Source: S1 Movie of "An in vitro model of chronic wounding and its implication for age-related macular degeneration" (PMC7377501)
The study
The authors grow differentiated human fetal retinal pigment epithelium (RPE) cells as a pigmented monolayer on laminin-coated wells with gold electrodes. A strong electrical pulse (ECIS system; 3 mA, 60 kHz, 15 s) kills cells on and directly next to the electrode. They study how the remaining cells respond to one wound or to repeated daily wounds.

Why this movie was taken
It is part of the basic description of the wound response, to accompany electrical impedance recordings. The text cites it when describing a single acute wound, though the caption does not state the number of wounds. Phase contrast, single panel, no fluorescent marker. The wounds are described as paddle-shaped; the round part of the electrode is 350 µm across. Dead cells were rinsed off about 2 h after wounding; whether 0:00 is before or after this is not stated. One image every 30 min; printed clock 0:00 to 18:00, read as hours:minutes. Scale bar 300 µm (printed as "μM").

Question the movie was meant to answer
What do the cells near the lesion and those farther away do after the wound, and when?

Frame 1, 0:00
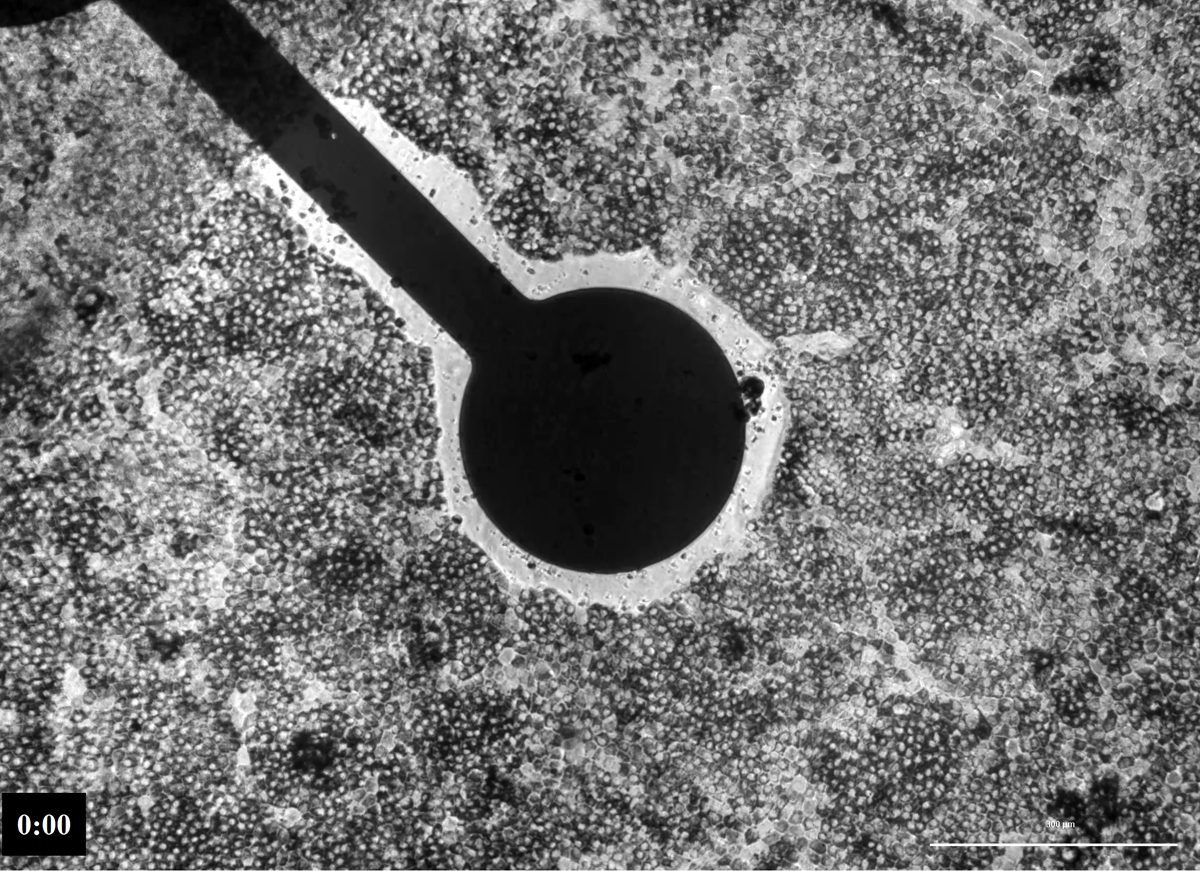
The retinal pigment epithelium (RPE) is a single sheet of polarised, melanin-rich cells that in the eye supports the photoreceptors and, through its tight junctions, forms the outer blood-retina barrier. Mature RPE cells are normally packed, non-migratory and rarely dividing, so a wound tests whether survivors can loosen that state, spread or crawl over bare matrix, perhaps divide, and then rebuild a barrier. The impedance recordings follow that barrier electrically; this movie asks which cells do the work, and when.

At 0:00 the pulse has already killed the cells beside the electrode, leaving a bare, paddle-shaped margin, about 30 µm wide left of the disc and 45–55 µm elsewhere around it, dotted with small remnants and a pigmented clump. With so few corpses left, the dead cells have probably been rinsed off already. Loss stops abruptly partway up the stalk, perhaps where insulation shielded the cells. The thin gold passes a little light: surviving cells on that upper stalk show as dense dark mottling, while the wounded stalk and disc are smooth apart from a few clumps. Mottling can therefore serve as a sign of pigmented cells on the metal, though pale cells would be missed.

The surviving cells still look differentiated right up to the wound: they are compact, cobblestone-shaped and dark with melanin. To the right of the disc a thin, pigment-free apron up to about 10 µm wide already fringes them, either an early lamella or membrane left by dead neighbours. Farther away the sheet is confluent, with patches of paler, sometimes larger cells, so uneven pigmentation is already present at the start of the movie and should not later be read as a wound response.

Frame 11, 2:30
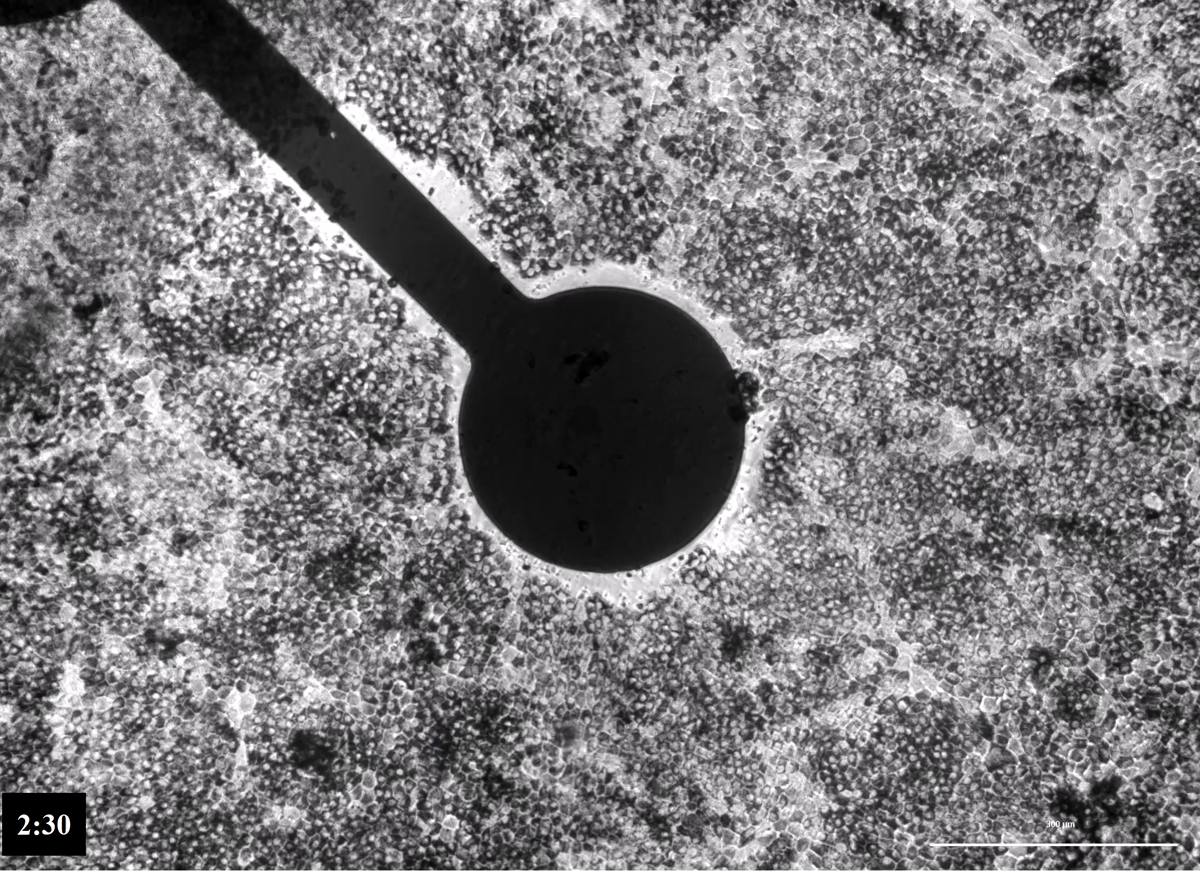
The RPE sheet has begun to close the wound by moving in as a continuous front. The edge shifts little in the first half hour, then advances unevenly: by 2:30 the left margin has narrowed from about 30 to 10–15 µm, and the upper, right and lower-left margins by about 10–15 µm, while the edge directly below the disc has hardly moved. Bare strips remain along the stalk. At roughly 5–10 µm/h where it moves, near the 8.6–10.7 µm/h reported for stem-cell-derived RPE refilling a wounded electrode (PMC4456427), the shift is too quick for division to explain, and I see no mitotic rounding.

Protrusions are visible. To the right, the pale apron travels ahead of the pigmented cells, and at the lower right a fan of pale, streaked processes about 20 µm long opens into the gap. These look like lamellipodia, so crawling on laminin, probably by Rac-driven actin assembly, is doing at least part of the work; contraction of an actin cable around the edge could contribute unseen.

Only the first rows move inward. Cells that began 80–110 µm from the rim have come in about 4 µm, and those beyond 140 µm not at all. To the right, rows 130–230 µm back even slip about 8 µm away from the wound, perhaps because the cut sheet recoils there. The front cells stay pigmented and attached, though looser than the original cobblestones, so melanin-bearing cells can move without first depigmenting.

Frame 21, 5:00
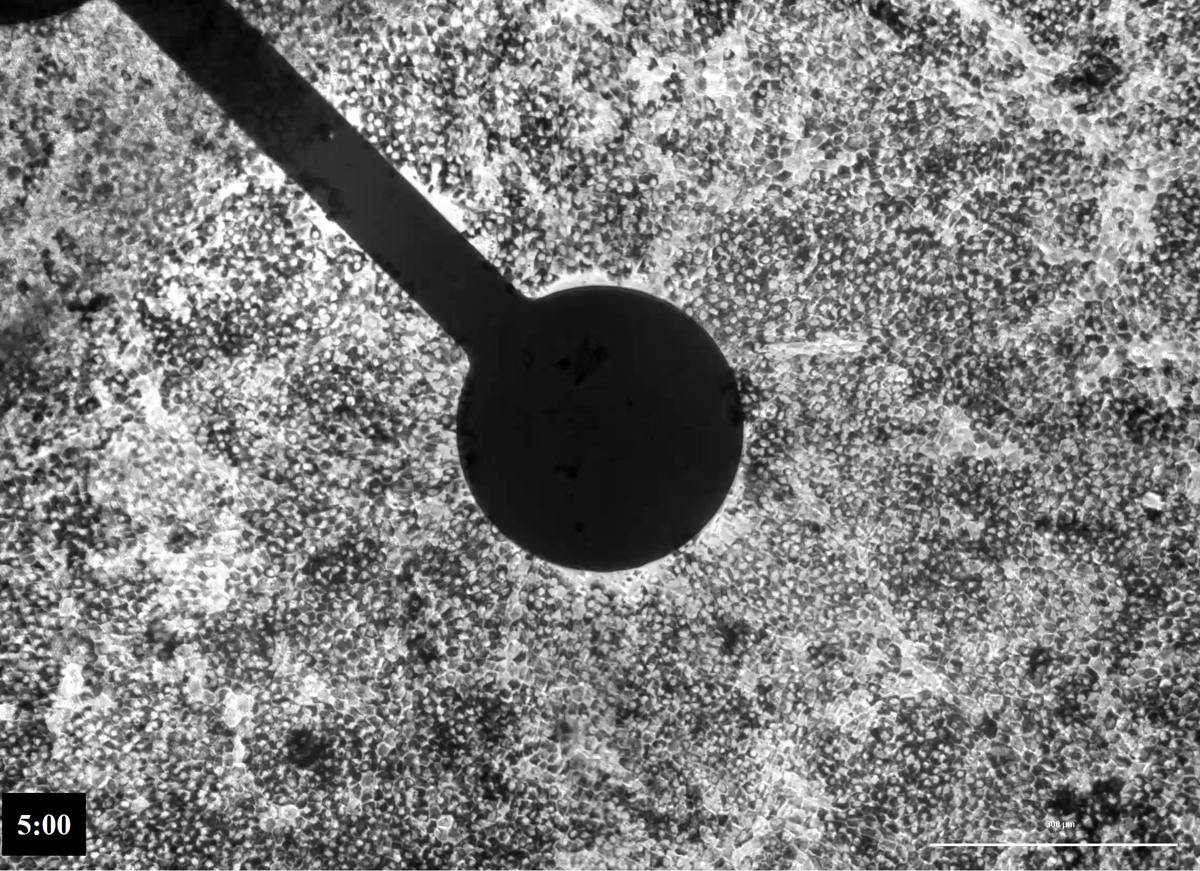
The RPE sheet has now covered most of the bare matrix around the electrode, and its front is reaching the gold. The left side has closed since about 3:30–4:00. On the right the pale leading lamella is at or near the rim by 5:00, with pigmented cell bodies still about 10 µm behind; gaps remain above, below and to the lower right of the disc and along the upper side of the stalk. The upper margin shrinks from about 30 to 20 µm, roughly 4 µm/h, so the front is not equally fast everywhere. Tissue just behind the edge speeds up, from about 3 µm/h in the first hours to 5–6 µm/h.

At the lower right the fan of pale processes has become a group of broad, flat, melanin-poor cells spanning much of the gap, which favours spreading and crawling, though a contractile cable is not excluded. Movement is now passed further back: rows that began 80–110 µm from the rim gain about 11 µm in this interval, rows at 140–170 µm about 4 µm, and those beyond 200 µm nothing. The sheet is therefore stretching toward the wound from its edge backward, without sliding inward as a whole.

The pigmented clump at the right rim shifts onto the gold, and dark patches appear just inside the left rim, where the matrix closed first. Advancing cells are probably carrying the clump and starting to cross the electrode, but paler cells would not show through the metal. The wound over the disc itself cannot be called closed.

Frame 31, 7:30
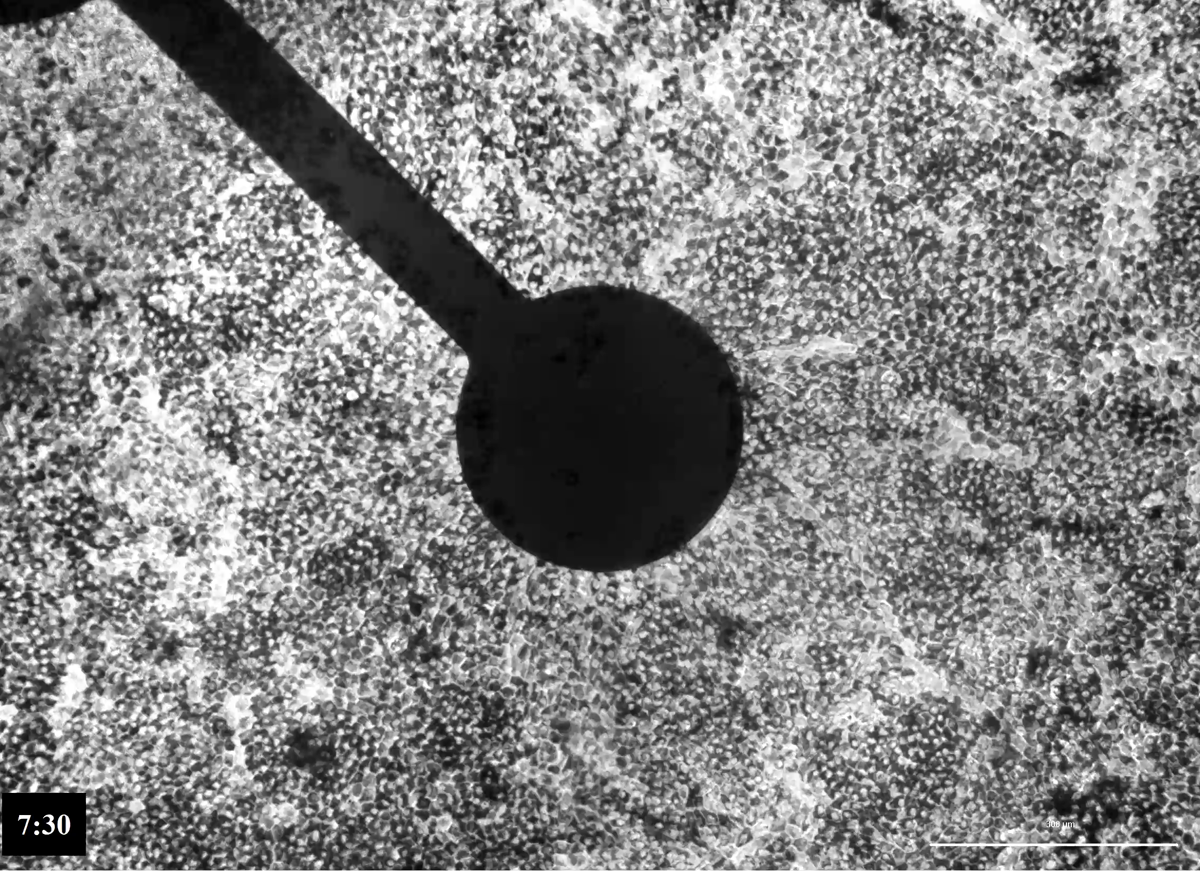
The RPE sheet finishes covering the matrix around the electrode and is now probably closing over the gold itself. The last bare strips, above the disc and along the upper side of the stalk, shrink steadily and are gone by about 7:00–7:30. Pigmented patches multiply just inside the disc rim and spread inward from both edges of the stalk, leaving its centre clear. Since they appear along the edge roughly in order of arrival, deepest on the left where the matrix closed first, they are most likely melanin in the advancing cells; paler cell bodies or thin lamellipodia ahead of them would be missed.

The pull now reaches further back. In this interval rows that began 80–110 µm from the rim gain about 11 µm, rows at 140–170 µm about 5 µm, and rows at 200–240 µm, until now still, about 4 µm. A pale group of cells to the right of the disc shows the same gradient: its inner cells have been drawn some 25–30 µm toward the rim since the start, while its outer end, about 150 µm out, has hardly moved, so the group has become longer. A pale patch about 250 µm away stays put.

Inward motion thus starts row by row, later with distance, as in other wounded monolayers, where motion spreads backward from the front (PMC4109844). This suggests leaders pulling followers through intact junctions, or freed space letting each row crawl in turn.

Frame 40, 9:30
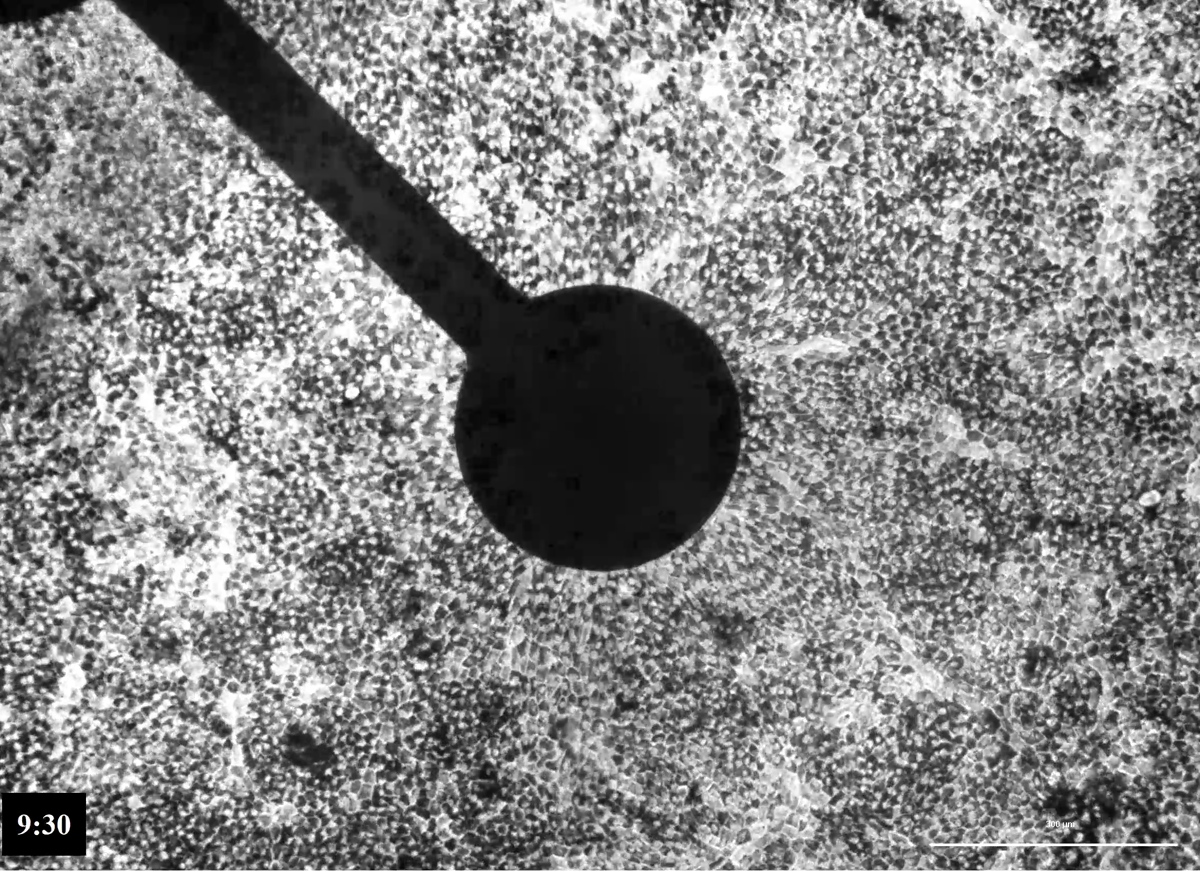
The RPE sheet is now closing the wound over the gold, drawing on several rows of cells behind the hidden front. Dark, probably melanin-bearing patches reach farther in from the left and right of the disc, now a few tens of micrometres from the rim. On the stalk, patches occupy much of the once clear centre, so the fronts from its two sides may be meeting. The narrow stalk would close first because each front has only about 45 µm to cross, against about 175 µm on the disc, whose centre still lacks new patches.

Cells around the disc, most clearly to its right and lower right, become longer and align radially, while most of the distant sheet keeps its cobblestone form. The matrix stays covered, so followers are probably stretching and migrating with adhesions intact. Radial alignment fits inward traction, but could reflect passive stretching or cryptic lamellipodia beneath neighbours. Cable contraction at the hidden front remains possible.

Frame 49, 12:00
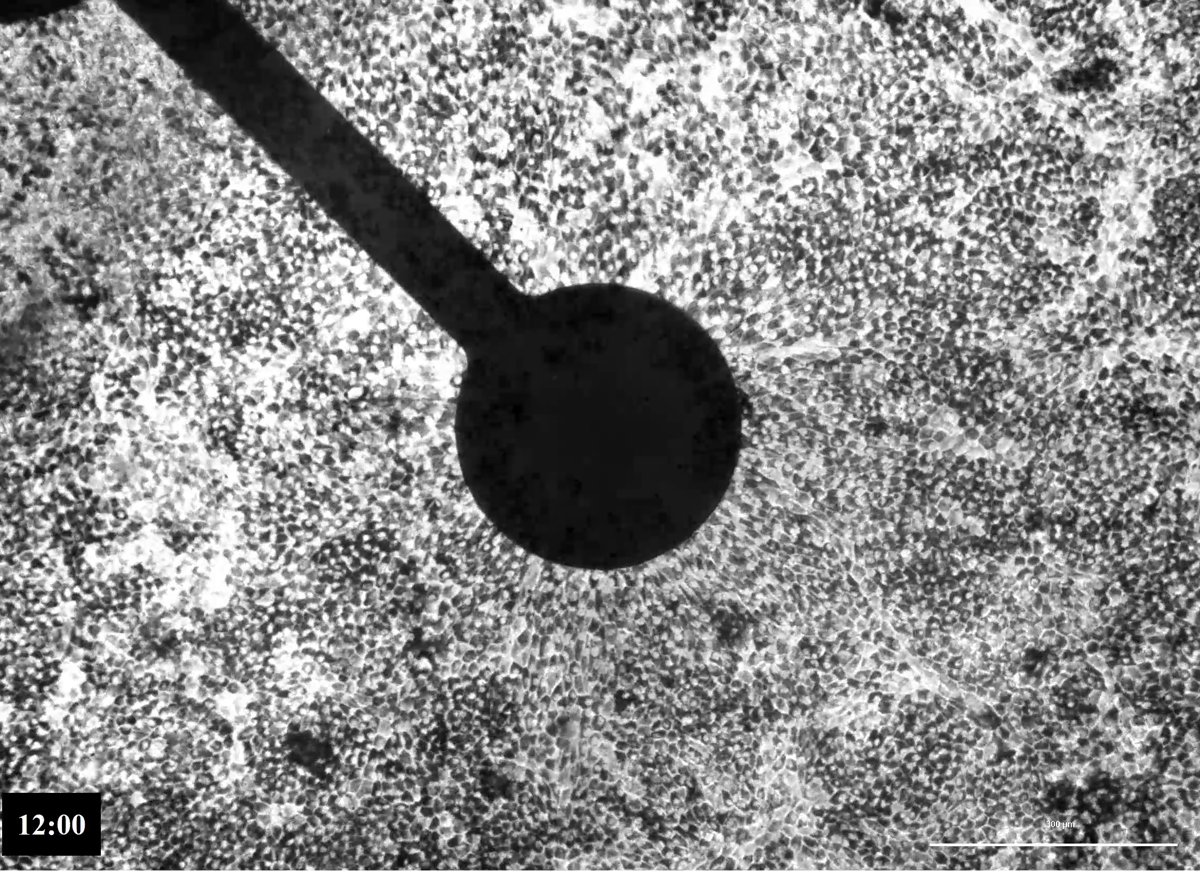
The RPE sheet keeps feeding cells onto the disc, and the pull is recruiting still more rows. Cells that began 80–110 µm from the rim come in by about 11 µm in this interval, those at 140–170 µm by about 5 µm, and even those at 240–280 µm, still until about 7:30, by about 3 µm. Beyond roughly 300 µm the sheet hardly moves. The closure is thus drawing on a collar of many rows, each contributing less than the one in front.

Radially elongated cells are clearest to the lower right and upper right, within roughly 100 µm of the rim. The pale group to the right no longer lengthens: its outer end now travels inward too, as the pull reaches it. Left of the disc cells move in at least as far but show no consistent radial elongation, so there the sheet may be spreading by loosening and neighbour exchange more than by stretching; that area is also nearly saturated, so its pallor cannot be read as thinning. These patterns support tension passed through intact junctions, although followers may also crawl.

Pigmented patches now line most of the disc rim, including its lower part, in a band roughly 40–60 µm deep, while the centre stays clear. Along the stalk, mottling spans the full width near the disc, consistent with its fronts having met there, but a narrow clear lane persists farther up. Division still appears unnecessary, as I see no clear mitotic rounding.

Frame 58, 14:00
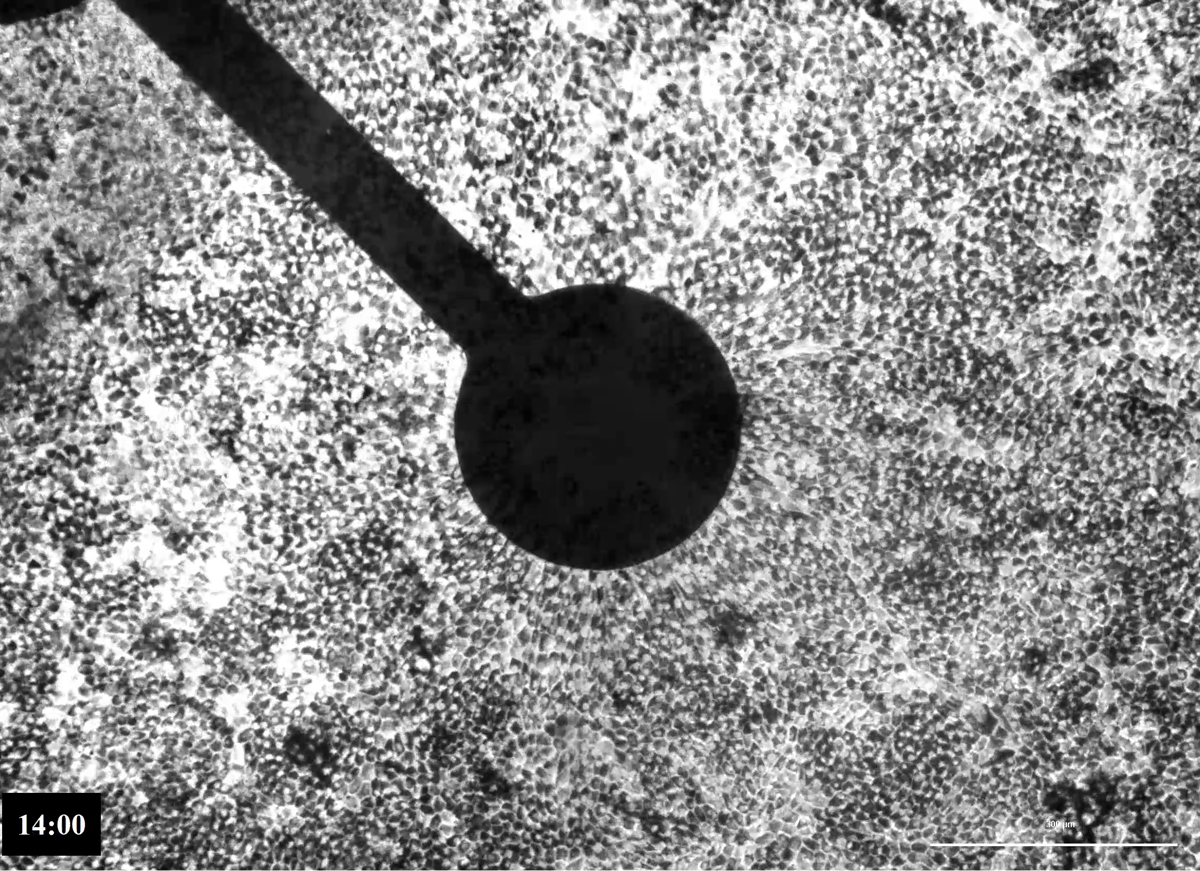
The RPE sheet is still closing over the gold from all around, and the open centre is shrinking. The pigmented patches thicken into a broken ring, about 70 µm deep to the right and left of the disc and 80–110 µm deep above, below and at the lower left. That is a gain of roughly 20 µm in 2 h on the right and more elsewhere, about 10 µm/h or faster, although faint patches may be registered late because the image is heavily compressed. Moving from the surrounding matrix onto the electrode has apparently not stalled the cells. Tissue outside the rim moves more slowly, at about 3–4 µm/h, so cells on the gold are probably spreading as they go instead of simply being pushed in at their old density. No patches have clearly reached the centre, though a thin, melanin-poor front there would be missed.

Behind this ring, followers stay elongated and radial, especially to the right and lower right. Rows that began 170–200 µm from the rim gain about 3 µm in these 2 h and those beyond 300 µm almost nothing, so supply still comes from nearby rows stretching and migrating, with a weaker contribution from farther back. Left of the disc the sheet stays continuous and no gap opens. The clear lane on the stalk fills in, so the wound there looks closed to pigmented cells. I see no clear mitotic rounding.

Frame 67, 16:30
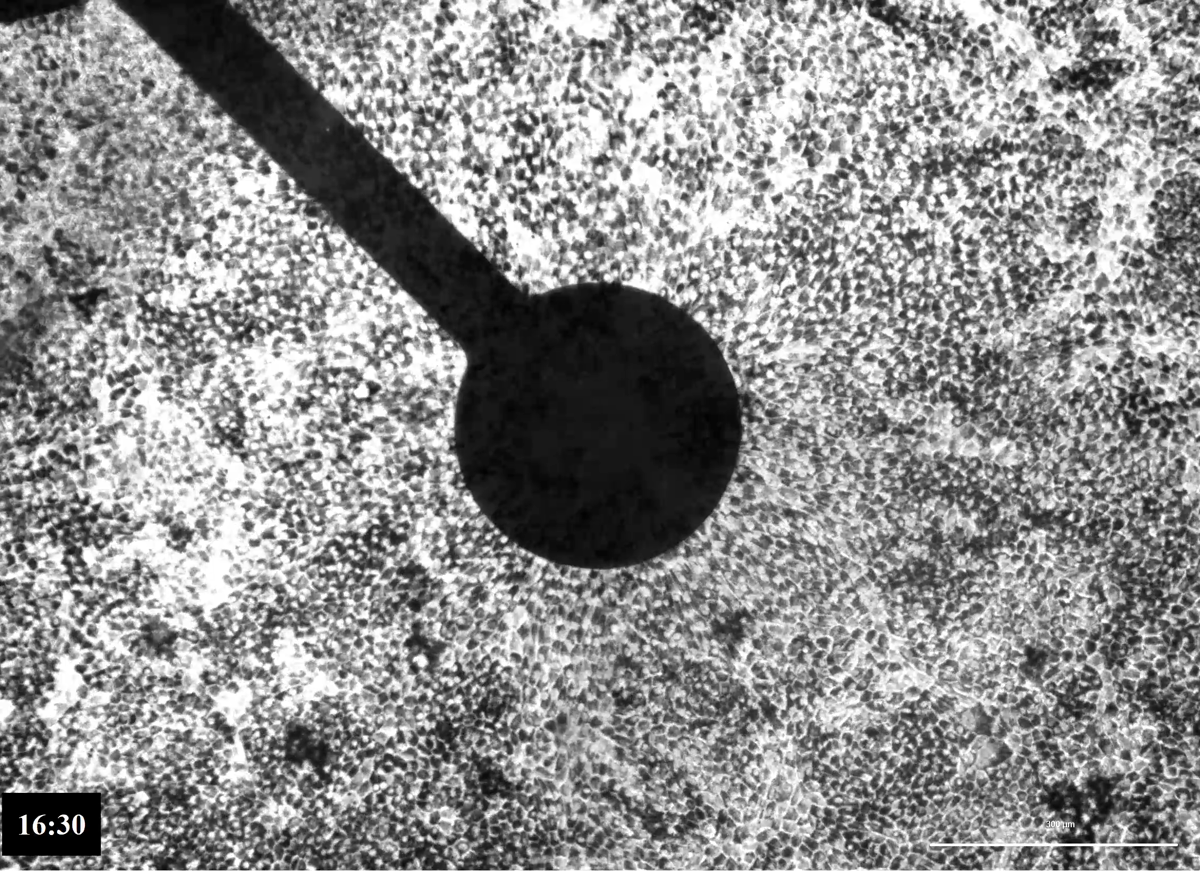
The RPE sheet is still bringing pigmented cells onto the gold, but the rows nearest the rim are slowing. Just outside the rim inward speed falls from about 3.4 µm/h at 14:00 to 2.6 µm/h, about half its 7:00–10:00 value, while rows 80–200 µm back keep coming at 2–4 µm/h. Arriving cells therefore bunch up behind slower ones. To the right of the disc, long radial cells gradually become shorter and more polygonal, and the pale band there shortens and breaks up, whereas at the lower right radial alignment persists or strengthens.

Slowing and shortening could mean that the hidden fronts have met and traction has fallen; in stem-cell-derived RPE, elongated cells returned to a polygonal shape after repopulating a wounded electrode (PMC4456427). Alternatively, rows arriving from behind may be relieving the stretch while the centre is still open. The pigmented ring deepens to about 90–100 µm on the right and 110–130 µm elsewhere, but the centre remains largely free of patches. Closure there is therefore unproven, since melanin-poor cells would be missed.

The matrix stays covered. Cells that began 240–280 µm away keep their cobblestone form but have now come in about 10 µm altogether, so the response has spread well beyond the wound while remaining graded. Rounder cells need not mean the barrier has recovered; impedance would test that.

